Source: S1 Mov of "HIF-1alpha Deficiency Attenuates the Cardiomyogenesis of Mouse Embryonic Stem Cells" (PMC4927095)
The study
The authors let wild-type (HIF-1alpha+/+, line R1) and HIF-1alpha knockout mouse embryonic stem cells differentiate spontaneously through embryoid bodies, and ask what the oxygen-responsive transcription factor HIF-1alpha does in the formation of cardiac-like cells. Embryoid bodies grow in suspension for 5 days, then are seeded on gelatin-coated dishes in medium with insulin-transferrin-selenium for up to 15 more days.

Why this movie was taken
It is the wild-type example of the recordings used to analyse contractile activity with the CBAnalyser software; a separate movie shows the knockout. Single panel, phase contrast, digital camera on an inverted microscope at room temperature; no fluorescent marker, so colour reports no molecule. Recordings of embryoid bodies or individual cells lasted about 5 min per sample; the duration and frame interval of this file are not stated. The day of differentiation is not given (analyses used 5+10 and 5+15 days). No scale bar or clock.

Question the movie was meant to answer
Does any part of the wild-type culture move, where, and with what timing?

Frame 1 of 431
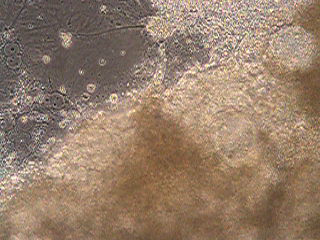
This is a wild-type embryoid body that has settled on gelatin and is spreading. Its core remains a multilayered mass, so thick that little light passes and no single cell can be resolved. Around it the tissue thins into a granular, crowded outgrowth and then a sparse fringe, where very flat cells show large oval nuclei with dark nucleoli. One long, thin process or cell edge stretches across nearly bare substrate to the outgrowth, and the small, bright round cells nearby are loosely attached, dividing or dying; one frame cannot say which. Paler rounded areas within the mass may be cysts.

In such cultures, mesoderm-derived cells can become cardiomyocytes. Pacemaker-like cells depolarise spontaneously, gap junctions pass the action potential on, and calcium entry with release from the sarcoplasmic reticulum makes sarcomeres shorten, so coupled cells twitch together and tug passive neighbours. HIF-1alpha, normally degraded when oxygen is plentiful, probably accumulates in the poorly oxygenated core; the study asks whether its loss alters this cardiac programme.

Phase contrast identifies no cell type here, and a still frame cannot reveal beating. What would is rhythmic, recoiling displacement, and the flat cells and bare substrate provide a reference against which to judge it.

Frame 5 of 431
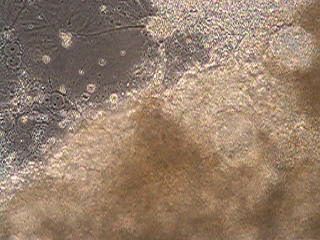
The embryoid body shows no resolvable contraction over these five frames. The tip of the thick core, the strand of cells linking it to the outgrowth and the paler rounded areas all hold their positions relative to the flat cells and the rounded cells on the substrate. The faint changes in texture within the dense tissue are no larger than the flicker between neighbouring frames, so they are not evidence of twitching.

This stillness does not mean the tissue lacks cardiomyocytes. Beating cells relax between action potentials, while calcium is pumped back into the sarcoplasmic reticulum and the pacemaker cells drift towards threshold, and recording at room temperature probably lengthens that pause. With no stated frame interval, the sample may simply fall between beats. Equally, any contractile cells could lie deep in the core or outside this field. For now, these frames serve as a resting reference for judging later displacement.

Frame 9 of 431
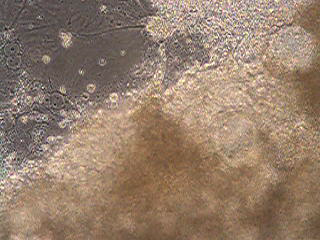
The embryoid body now moves as a coupled tissue, and this is probably its first visible contraction. The margin facing the bare substrate begins to shift at frame 7, has nearly its full displacement by frame 8 and peaks at frame 9; small edge cells are carried outward and along the margin toward the core tip, by at most about a tenth of a flat-cell nucleus. The flank on the other side of the core tip, bordering the crowded outgrowth, moves in the same beat. The core tip, the strand attached to it and the pale rounded areas barely move, and the flat cells and rounded cells on bare substrate stay put, so neither stage drift nor vibration explains it.

Such an abrupt onset suits actomyosin shortening triggered by calcium, far better than crawling or spreading. Cardiomyocyte-like cells probably shorten within or beneath both flanks, thickening the tissue or tugging it sideways, while cell junctions and matrix carry the force to passive edge cells; where the pull originates cannot be seen. The displacement persists at frame 9, so recoil and rhythm remain to be shown. The earlier stillness now looks like a pause before movement.

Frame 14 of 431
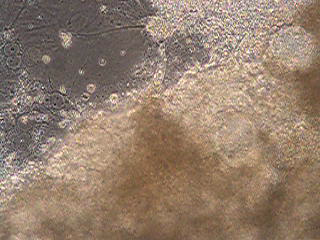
The embryoid body now relaxes, giving the earlier displacement the second half of a twitch. Both flanks hold most of their displacement through frame 10, then the margin falls back sharply by frame 11 and creeps the rest of the way, with only about a twentieth of the displacement left at frame 14. Small edge cells return to their earlier arrangement with it. The strand at the core tip keeps the same bend throughout, so it bears little of this load, and the flat cells and the rounded cells on bare substrate stay still.

Underneath, contractile cells have probably lowered their calcium, by pumping it into the sarcoplasmic reticulum and exporting it through sodium-calcium exchange. Their cross-bridges then detach, and stretched cells and matrix pull the tissue back; the slow tail could be viscous creep of the passive tissue or the last calcium being cleared. This quick reversal strengthens the case for cardiomyocyte-like contraction over migration, though phase contrast cannot identify the cells. One shift and return, lasting only a few frames, still does not establish a rhythm.

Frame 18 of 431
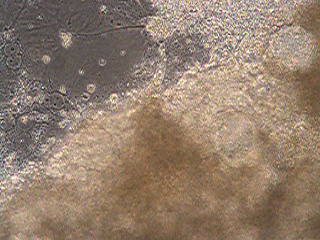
The embryoid body is at rest again, with no resolvable displacement over these five frames. The margin of the thick mass, the small cells along it, the bowed strand at the core tip and the pale rounded areas all keep their positions relative to the flat cells and the rounded cells on bare substrate. Small changes in grain are no larger than frame-to-frame flicker.

That the tissue stays put after its return suggests the earlier movement was a discrete twitch followed by relaxation, rather than the start of a steady retraction or spreading. In contractile cells, this pause would correspond to diastole: cytosolic calcium is low, few cross-bridges are attached, and pacemaker-like cells are probably drifting slowly back towards threshold. None of this electrical or calcium activity is visible here. A second displacement at the same sites would be the first evidence of repetition, and further ones would be needed to judge its regularity.

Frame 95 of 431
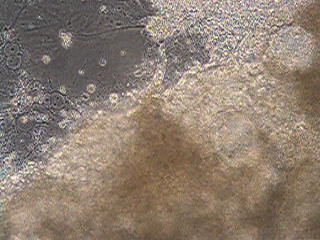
The embryoid body is beating repeatedly, so the earlier shift and return now reads as one twitch in a series. Five beats peak at frames 26, 43, 60, 76 and 93, with onsets 16.7–16.9 frames apart. In the last full cycle, small cells along the margin are already recoiling at frame 78, stay near rest until about frame 90 and are displaced again by frame 92. Each beat is short, about 3.5 frames at half its height, followed by a longer rest; the rate in seconds is unknown. Flat cells and loosely attached round cells remain still.

Recoil this regular at the same two flanks suits a pacemaker-driven, electrically coupled group of cardiomyocyte-like cells tugging on passive edge cells. The two flanks start within about a fifth of a frame of each other, so excitation probably reaches both almost together. Between beats the margin returns to nearly its position at frame 18, so the tissue deforms elastically without obvious spreading or net retraction. This wild-type body therefore contracts, but one movie cannot show that HIF-1alpha is required.

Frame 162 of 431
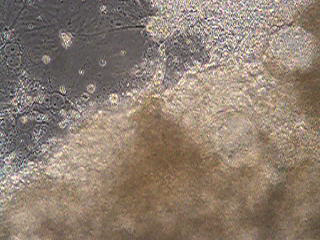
The embryoid body keeps beating at about the same pace. Four beats peak at frames 110, 127, 143 and 160, with onsets 16.4–16.9 frames apart and none missing. Margin cells are already recoiling at frame 145, are close to rest by about frame 149, stay there until frame 157, then shift again at frames 158–159. At frame 162 they have mostly recoiled, as at frame 145. The flank on the other side of the core tip beats with them, while the strand and core tip between the two flanks stay nearly still.

The quick pull, short hold and long rest suggest that a pacemaker group, probably using HCN current and calcium-driven sodium-calcium exchange, as described for mouse embryonic stem cell-derived cardiomyocytes (PMC8091699), still recruits its coupled neighbours. The margin's return to nearly the same resting place implies that calcium is cleared and cross-bridges detach between beats, with no sign of lasting contracture. Flat and rounded cells on the substrate remain in place, so the outgrowth has not visibly remodelled; the contractile cells themselves remain unidentified.

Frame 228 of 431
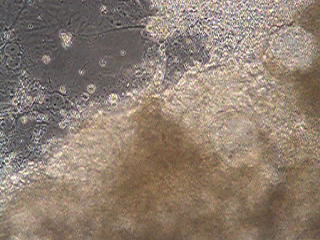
The embryoid body is holding a steady beat, with little sign of slowing, fatigue or lasting contracture. Four beats peak at frames 177, 193, 209 and 226, with onsets 16.1–17.0 frames apart. Margin cells are mostly recoiled at frame 211, lie close to rest by about frame 215, stay there through frame 223 and are displaced again by frame 225. The size of the displacement and the time it is held are the same as in the first beats, so each contraction is still brief compared with the rest that follows.

This regularity would suit one dominant pacemaker group capturing its coupled neighbours; competing pacemakers or intermittent conduction block would probably produce more uneven timing. It also fits the two flanks, which still begin to move within about a fifth of a frame of each other on most beats, as if excited in the same order each time. The same margins yield each time and the flat cells remain in place, so tissue attachments appear unchanged. Cooling at room temperature could slow the pacemaker, but no clear slowing appears here.

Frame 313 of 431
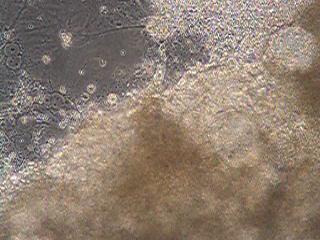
The embryoid body is still beating at essentially the same pace, and its relaxation has not visibly deteriorated. Five beats peak at frames 243, 260, 277, 294 and 311, with onsets 16.7–17.5 frames apart. Margin cells are mostly recoiled at frame 296, return close to rest by about frame 300, stay there through frame 308, are displaced again by frame 310 and are recoiling at frame 313. The difference from earlier intervals of 16–17 frames is too small to show slowing.

This persistence suggests that contractile cells still have enough ATP for cross-bridge cycling and calcium removal: a failing supply would probably prolong relaxation or leave the margin partly contracted, and neither is evident. HIF-1alpha promotes glycolysis in many cells, but steady beating here cannot reveal whether it supplies this energy or helped cardiomyocytes form. The flat cells remain anchored and the embryoid body's outline is largely unchanged, so repeated pulling has caused no obvious detachment or spreading. One bright round cell at the beating margin has slowly shifted sideways by a small part of its diameter, so attachments at the edge are not entirely fixed.

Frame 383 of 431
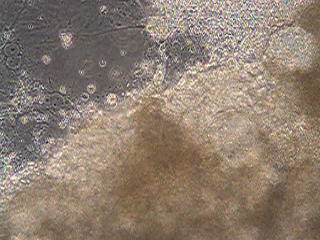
The embryoid body's rhythm abruptly quickens, then begins to slow back. After the beat at frame 311, beats peak at frames 323, 336, 350, 366 and 381; onsets follow at 11.8, 13.7, 13.8, 15.3 and 15.4 frames, instead of about 17. The order of movement changes with the first early beat: the flank bordering the crowded outgrowth now starts about half a frame after the substrate-facing flank, where before they differed by only 0.1–0.2. The first two early beats are also about 8% smaller, then recover.

A shortened interval together with a new activation delay points to a faster focus, probably nearer the substrate-facing flank, taking over from the earlier pacemaker and then slowing. In cultured mouse ventricular cells the origin of spontaneous excitation also switches (PMC9541716). The smaller early beats probably reflect incomplete recovery of calcium stores or channels. Dropped frames would not change the order of the flanks. At the peaks two small edge cells stand out together, as the margin carries them outward and perhaps lifts them into focus. Recoil stays as prompt as before, and the flat cells stay anchored.

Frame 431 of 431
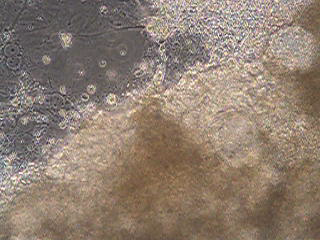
The embryoid body ends the recording still beating, with the same brief pull and elastic return, and slightly faster than its original pace. Beats peak at frames 396, 413 and 429, with onsets 15.5–16.2 frames apart, compared with about 17 before the rhythm jumped. The flank bordering the crowded outgrowth still starts about half a frame after the substrate-facing flank, so the newer order of activation has persisted while the rate has largely recovered. That suggests the later focus still leads, rather than the original one having resumed.

In the last ten frames the blurred bodies floating above the substrate jostle while the flat cells stay still, and the whole field jolts at frame 431; the dish or medium was probably disturbed, so the final recoil cannot be measured well. Before that, the margins kept returning to rest and calcium was presumably still cleared promptly. The recording shows contractile tissue in a wild-type body; the exact origin of each beat, its rate in seconds, and any dependence on HIF-1alpha remain unresolved without identity markers, timing and the knockout comparison.

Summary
The wild-type embryoid body behaves as an elastic tissue driven by an internal rhythmic contractor. Cardiomyocyte-like cells, probably paced by a dominant focus and coupled through gap junctions, shorten together when calcium rises and displace passive margin cells. They then relax as calcium is cleared. Two flanks move, one facing the bare substrate and one bordering the crowded outgrowth; the core tip and strand between them barely do. The first beat starts at frame 7, peaks at frame 9 and is almost fully relaxed by frame 14. There are 27 beats. Onsets stay 16–17.5 frames apart until the beat at frame 311. The next interval drops to about 12 frames, followed by about 14, 14, 15, 15, 15.5, 16 and 16, so the rhythm jumps and then drifts back most of the way. Relaxation is complete between beats, without contracture or lasting retraction. Flat cells on the substrate show no matching twitch.

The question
The movie clearly shows that part of this wild-type culture moves: the margins of both flanks, by up to about a tenth of a flat-cell nucleus. Each beat lasts about 3.5 frames at half height. Timing is regular at about 17 frames, then quickens abruptly after frame 311 and partly recovers.

The answer is partial in other ways. Beats per minute cannot be given without a frame interval, and the cells that pull are not identified. The companion knockout recording also twitches, in one small patch about every 19 frames, so beating itself does not require HIF-1alpha in that example. One body of each genotype, with no stated frame interval, cannot show an effect on rate, strength or how many cells beat.

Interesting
1. The rhythm change comes with a change in activation order. Up to frame 311 the two flanks start within about 0.1–0.2 frame of each other; from the beat at frame 323 the flank bordering the outgrowth lags by about half a frame, and this lasts to the end. A second focus nearer the substrate-facing flank probably took over. Origins of excitation also switch in cultured mouse ventricular cells (PMC9541716). I am confident of the change in lag, less so of its cause, since conduction between the flanks could have slowed instead. Dropped frames alone would not produce it. Calcium or voltage imaging would locate each beat's origin.

2. A pale, out-of-focus body beside the margin brightens gradually from about frame 150 and, especially after frame 311, shifts slightly with each beat, away from the embryoid body and back. Other blurred bodies lie nearby and jostle in the last ten frames. They are probably cells or debris suspended above the substrate and stirred by fluid, though a tether is possible. Focal stacks, a viability dye and drifting beads would separate these options.

3. The shape of the beat hardly changes although its rate does: the time held near full displacement is about 2.2–2.3 frames early and late, and the fall is equally quick. Only the two earliest of the fast beats are smaller, by about 8%. Extra beats arriving before calcium stores or channels fully recover would explain this. Pacing at fixed intervals with a calcium dye would test it.

